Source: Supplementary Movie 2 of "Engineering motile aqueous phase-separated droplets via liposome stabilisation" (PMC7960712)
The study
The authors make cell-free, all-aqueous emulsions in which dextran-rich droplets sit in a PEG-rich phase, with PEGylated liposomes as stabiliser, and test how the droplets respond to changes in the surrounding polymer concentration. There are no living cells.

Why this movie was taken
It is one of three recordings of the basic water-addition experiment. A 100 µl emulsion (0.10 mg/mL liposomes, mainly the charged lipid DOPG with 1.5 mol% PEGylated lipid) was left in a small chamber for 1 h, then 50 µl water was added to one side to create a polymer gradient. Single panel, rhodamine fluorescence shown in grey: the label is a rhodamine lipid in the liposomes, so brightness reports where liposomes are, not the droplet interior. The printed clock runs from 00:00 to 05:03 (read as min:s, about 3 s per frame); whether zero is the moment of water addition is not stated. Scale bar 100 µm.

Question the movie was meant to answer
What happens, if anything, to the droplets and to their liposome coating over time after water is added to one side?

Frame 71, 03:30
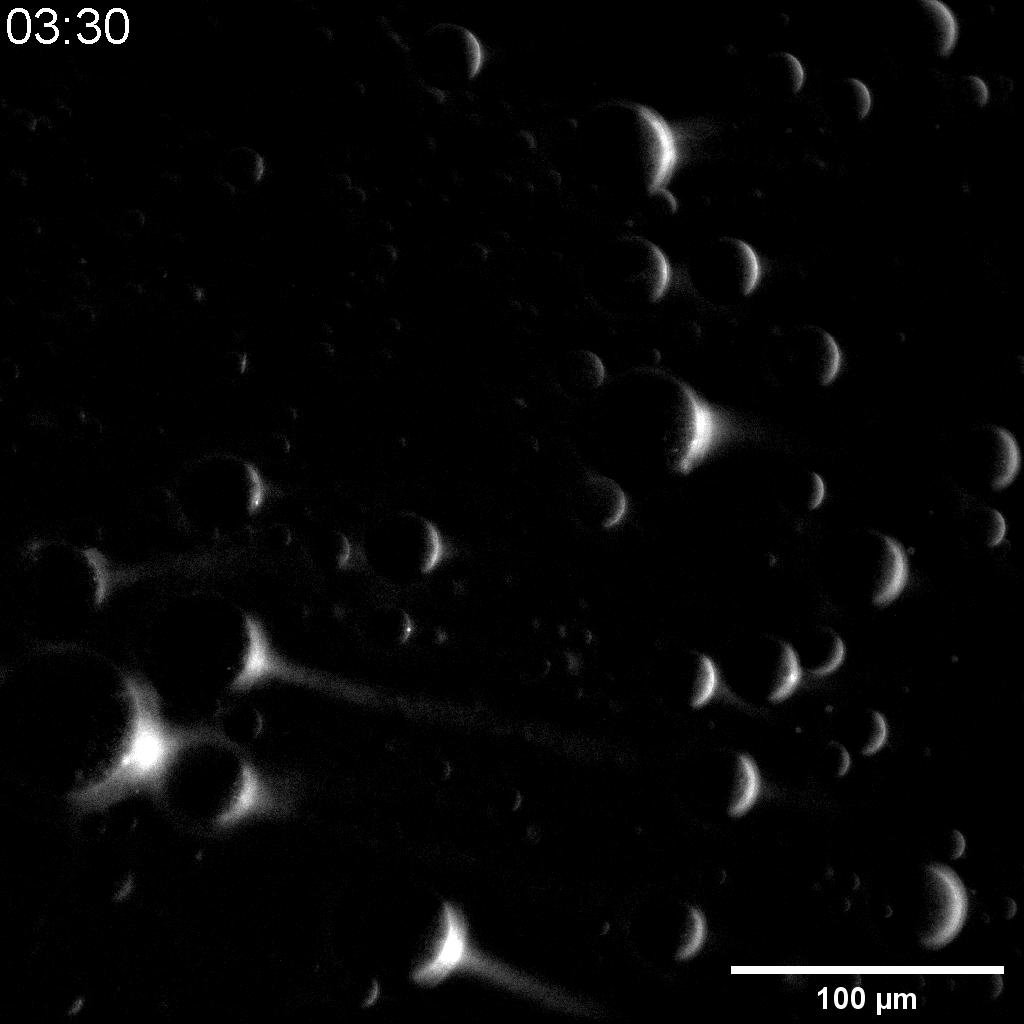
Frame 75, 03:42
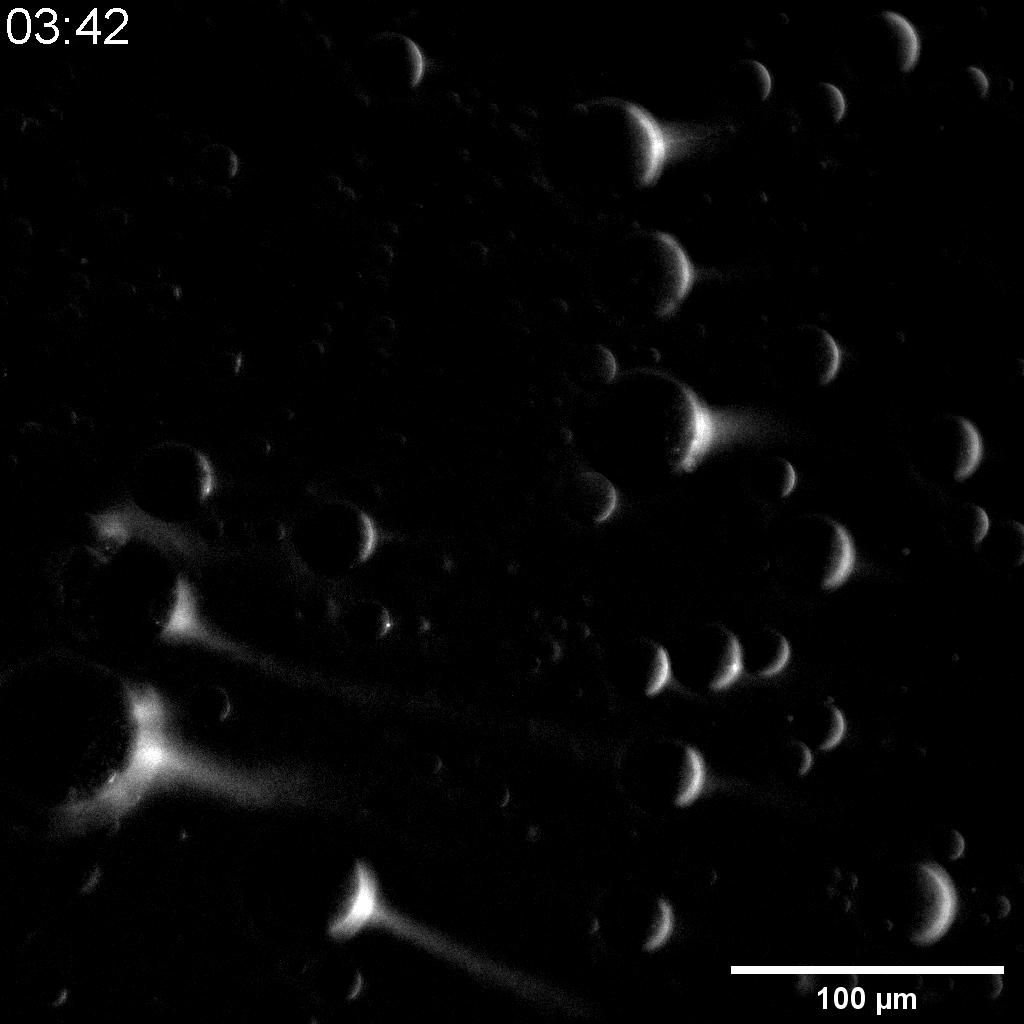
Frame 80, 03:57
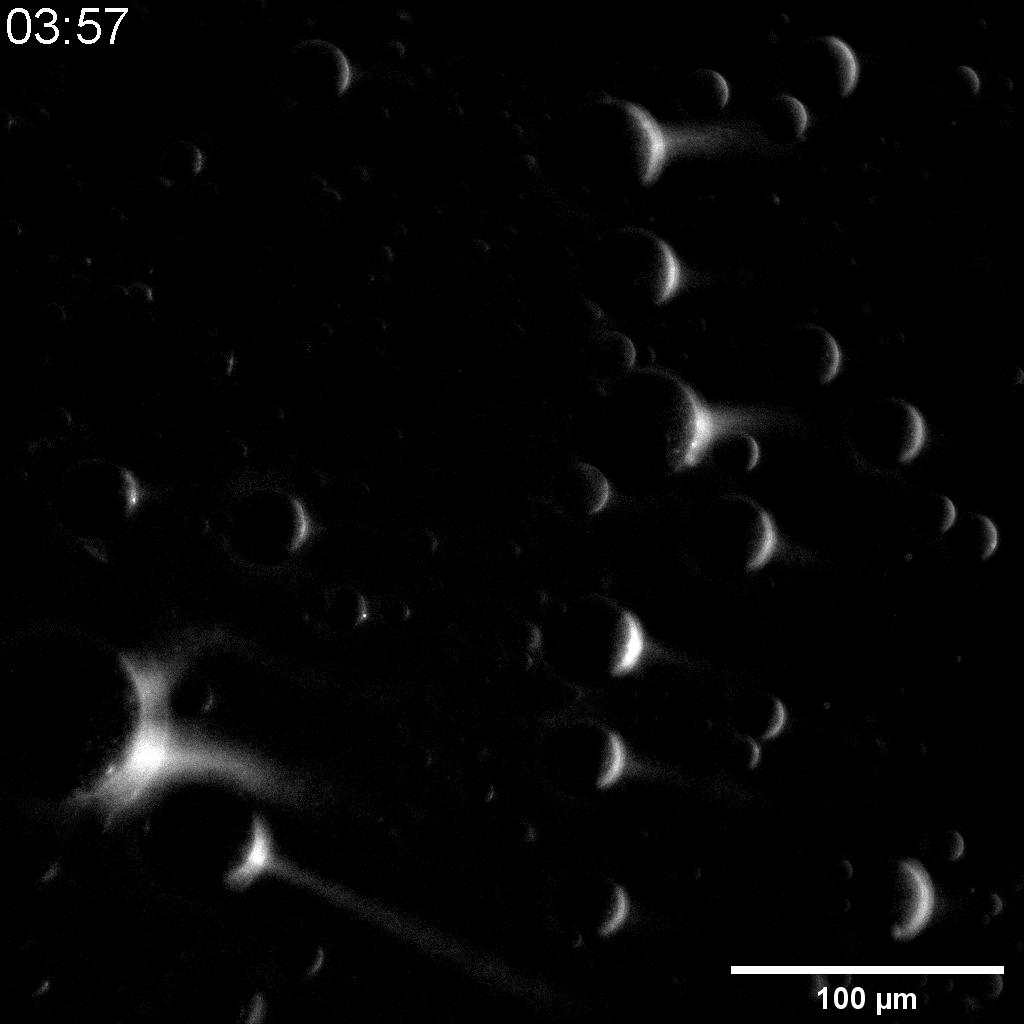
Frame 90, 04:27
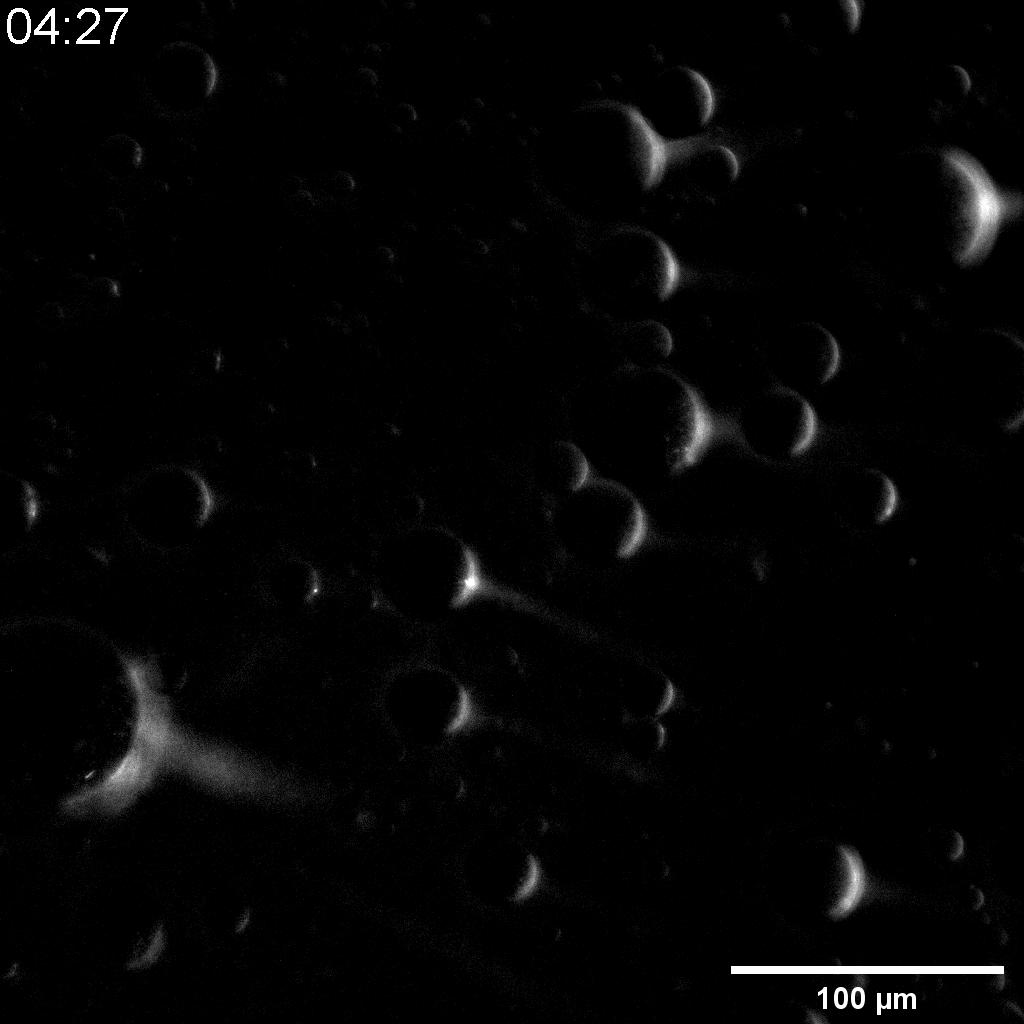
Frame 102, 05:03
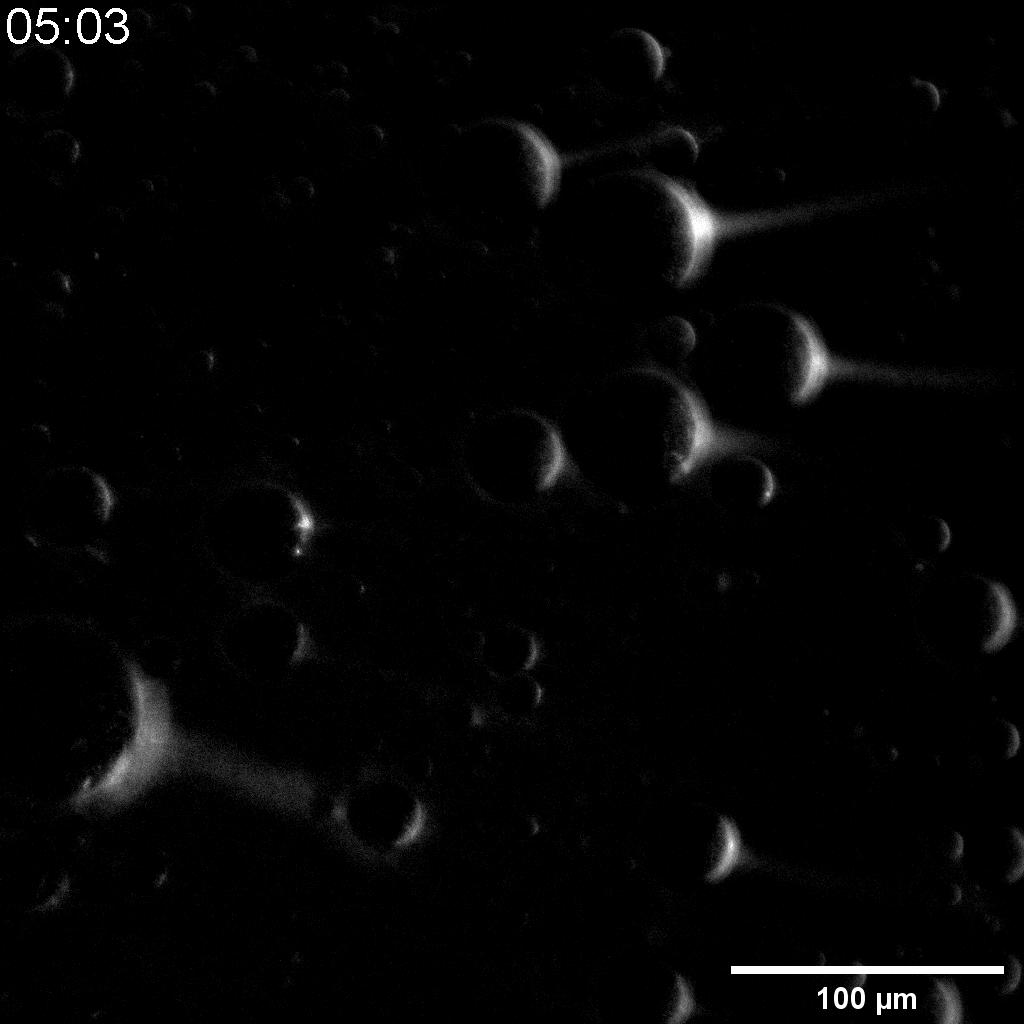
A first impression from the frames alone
Droplets run almost out of coat yet keep travelling at the same speed. Seen: around 03:57–04:09 both droplets have bright rear caps and tails. By 05:03 the upper one is reduced to bright points at its rear pole, the lower to a faint thin rim, and neither has a clear tail. Both still advance about 14–16 µm per 9 s (roughly 1.7 µm/s). Established: in the companion recording without liposomes some droplets still move. Inference: shedding can strip a droplet almost completely without stopping its engine, so the coat would be a passenger and reporter more than a motor. Falling interfacial tension on the dilute side would also weaken liposome attachment, which scales with tension times particle area. Focus change or weaker illumination toward that side could mimic part of the dimming.

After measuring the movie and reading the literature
Droplets shed much coat and keep moving
Two water-based droplets lose roughly half to two thirds of the fluorescent liposome coat at their rear and keep moving, though about a fifth to a quarter slower, which fits the paper's own conclusion that the coat is a brake and not the motor.

Late in the movie two dextran-rich droplets travel left with a liposome cap and tail behind them. The first reader saw them run almost out of coat at unchanged speed. Both halves are overstated. Tracking gives 2.23 to 1.60 um/s for the upper droplet and 2.01 to 1.62 for the lower. With contrast raised, both caps are still there at the end, and the bright point on the upper one appears when a small neighbour vanishes at contact. What holds is a large loss: rear-cap signal falls to 0.46 and 0.35 of its start between frames 80 and 100.

Is that loss real? The display is clipped at black and saturated in the upper cap, and no z-stack or flat field exists, so amounts are approximate. Some stalled droplets dim as well. But among 14 tracked droplets over these frames, faster ones lost more (Spearman -0.82), with no significant dependence on x. Stationary tracks in this movie lost a median 10% per 100 s, and static droplets in the PEG-addition control lost about 14% in 121 frames. Droplet radii stay steady. Shedding with motion is therefore the better account, with a minor shared dimming.

Does losing coat stop the droplet? In 38 of 42 tracks whose cap fell below 60% of its maximum, speed stayed at least 80% of what it was at that maximum: 17 of 20 here, 17 of 17 in Movie 1, 4 of 5 in Movie 3. That test is lenient, since many droplets had barely started. Measured from each droplet's own peak speed, 10 of 18 slowed below 85% while the cap also fell. So the coat is not shown to be needed for motion, but constant speed is not general either. The mechanism itself was not tested here.

The source paper already reports this. Supplementary Fig. 6 plots intensity flat before motion and then falling to about 0.4 through liposome loss. Fig. 4b sets falling intensity against rising speed. Fig. 5 shows uncoated droplets reaching top speed sooner, and the text calls the coat a dampener whose removal lets speed rise to the clean-surface value. 'Passenger' is thus too weak a word for what the authors call a brake.

What remains is the slowing after peak. Its cause, perhaps a weaker gradient near the water, neighbours or flow, is untested, and dips are visible in Figs 4d and 5 although I found no discussion of them in the passages read. The source is the only paper I opened; abstracts from the searches showed nothing closer.

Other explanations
1. Bleaching, illumination or focus causes most of the dimming: about 5%. For: stalled large droplets also fell to 0.64-0.81; Movie 4 static droplets lost about 14%. Against: loss tracks speed, not x; 17 stationary tracks in the main movie lost a median 10% per 100 s; radii steady. Movie 4 settings may differ. A minor contribution is likely.
2. The coat is the motor: about 5%. For: 4 of 42 depleted tracks fell below 80% of starting speed (3 main, 1 Movie 3), 7 of 42 have positive cap-speed correlation (5 main, 2 Movie 3), and 10 of 18 slow after peak as the cap falls. Against: all 17 depleted Movie 1 tracks sped up; D2 doubled speed between frames 60 and 80 with the cap nearly constant; the paper's uncoated droplets move.
3. Bulk flow carries them: about 5%. For: neighbours also drift left; no flow tracer was measured. Against: nearby large droplets are nearly fixed while D1 and D2 move at 2 um/s, and tails trail; the supplement argues against convection as the cause.

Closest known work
PMC7960712 (the source; the only paper opened): same experiment, same coat loss, same conclusion in stronger form. What differs is only these two droplets and counts of slowing after peak. Not opened, abstract opening only: PMC9091213 (chemotactic Janus emulsion droplets driven by Marangoni flows) and PMC13307370 (directional motion of phase-separated aqueous droplets); neither opening mentions liposome shedding.

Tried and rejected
- Equal speed: rejected by tracking and by the post-peak count.
- 'Reduced to bright points': a display effect plus a small-droplet fusion.
- Movie 3 in a check used a wrong scale (0.101 um/px; bar is about 204 px per 100 um), which also affected its speed cutoff; rerun with 0.490 in a check.
- Fixed bright spots as bleach reference: mostly the stalled droplets themselves.
- Total frame brightness (12.1 to 3.8): not a bleach rate, since droplets leave and shed coat.

